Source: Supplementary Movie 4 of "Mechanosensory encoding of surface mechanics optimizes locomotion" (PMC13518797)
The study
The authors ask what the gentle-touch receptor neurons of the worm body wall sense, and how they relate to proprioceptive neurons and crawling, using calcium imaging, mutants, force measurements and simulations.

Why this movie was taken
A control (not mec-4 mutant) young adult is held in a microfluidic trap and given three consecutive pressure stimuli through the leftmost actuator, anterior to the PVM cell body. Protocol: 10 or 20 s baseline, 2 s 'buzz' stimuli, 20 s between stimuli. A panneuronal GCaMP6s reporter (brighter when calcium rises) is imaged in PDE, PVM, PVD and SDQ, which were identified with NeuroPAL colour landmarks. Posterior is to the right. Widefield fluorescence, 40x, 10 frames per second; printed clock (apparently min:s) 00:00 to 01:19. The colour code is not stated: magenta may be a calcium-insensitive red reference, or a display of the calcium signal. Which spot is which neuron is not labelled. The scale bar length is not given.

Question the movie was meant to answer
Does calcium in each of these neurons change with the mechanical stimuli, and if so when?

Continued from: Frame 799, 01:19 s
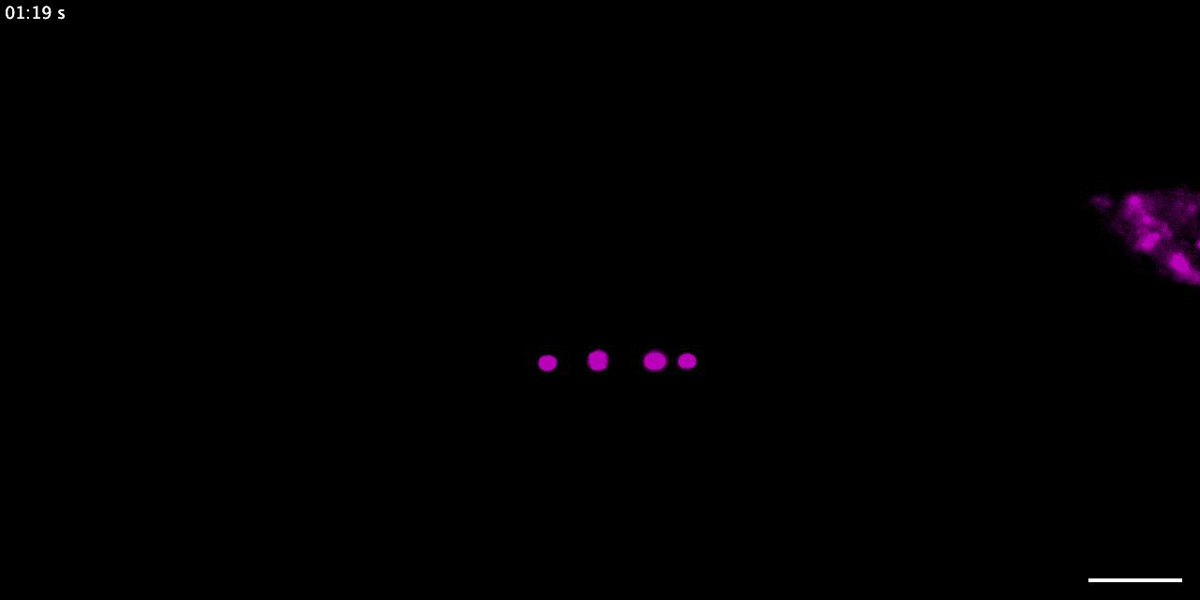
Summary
Mechanosensory neurons turn body-wall strain into calcium entry. In PVM, other work shows that strain opens MEC-4-containing channels; PVD and PDE carry mechanoreceptor currents of their own, and PDE also receives excitatory synapses from PVM (PMC4281349). Here, abrupt displacements at about 10, 32 and 54 s, 22 s apart and each lasting 2 s, were almost certainly the three presses; the printed label at 20 to 22 s marks no movement and is probably mistimed. Each press moved four neurons posteriorly and sideways, vibrated them and stretched their row by about a fifth to a quarter, most between the first two cells. The third neuron brightened within about half a second to a second of every press. The second brightened alongside it during the first press; after the later two, it and the first appeared bright only at release (34 and 56 s), when focus returned. The first showed a small focus after the first release too. The fourth showed no response. At release, the tissue recoiled past its resting length and relaxed over seconds, while calcium cleared over about 2 to 18 s, always in the order first, second, third. All four cells were at baseline by 72 s and stayed there until 79 s.

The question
The movie answers this partly. Calcium clearly changes with the presses in the third neuron, whose onsets are visible near 11, 33 and 55 s. The first and second neurons probably respond to every press, as the 12 and 34 s frames and the 56 s release show, but defocus hid most onsets (55 s frame), and the second was also active without a press. The fourth never visibly responds, although display thresholds could hide a small rise. With three responders among four presumed cell types, at least two are not PVM. Because the cells are unlabelled, the responses cannot be assigned to PDE, PVM, PVD or SDQ, and one animal cannot show their origin.

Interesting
First, the second neuron rose alone near 31 and 50 s, between presses. Both rises came with small movements of the worm, including a 2 to 4% closing of the gap between the first two cells, whereas slides of the whole row near 46 and 75 s brought none. This suggests a proprioceptive response or an input shared with the motor system; I am fairly confident of the rises, less so of the link, with only two events and the first closing ending before its rise. Long unstimulated recordings that track body movement, with and without unc-13 (which blocks most synaptic release), would test this.

Second, repetition changed the cells in opposite directions. The first neuron took about 2, 5 and 7 s to clear after successive releases and its bright area grew, while the second took about 14, 10 and 9 s and its bright area shrank; the third showed no trend in clearance time. One may facilitate while the other habituates. I am confident of the times, less so of the cause, given display saturation and changing focus. Linear, reference-corrected traces over more presses and animals would help.

Third, the fourth neuron moved and vibrated with the third yet stayed silent, so excitability may depend on cell type or process position rather than somatic displacement. I am moderately confident, though a weak signal at 0 s is the only hint that its GCaMP6s works. Moving the actuator, mapping neurite strain and identifying each cell would test this.

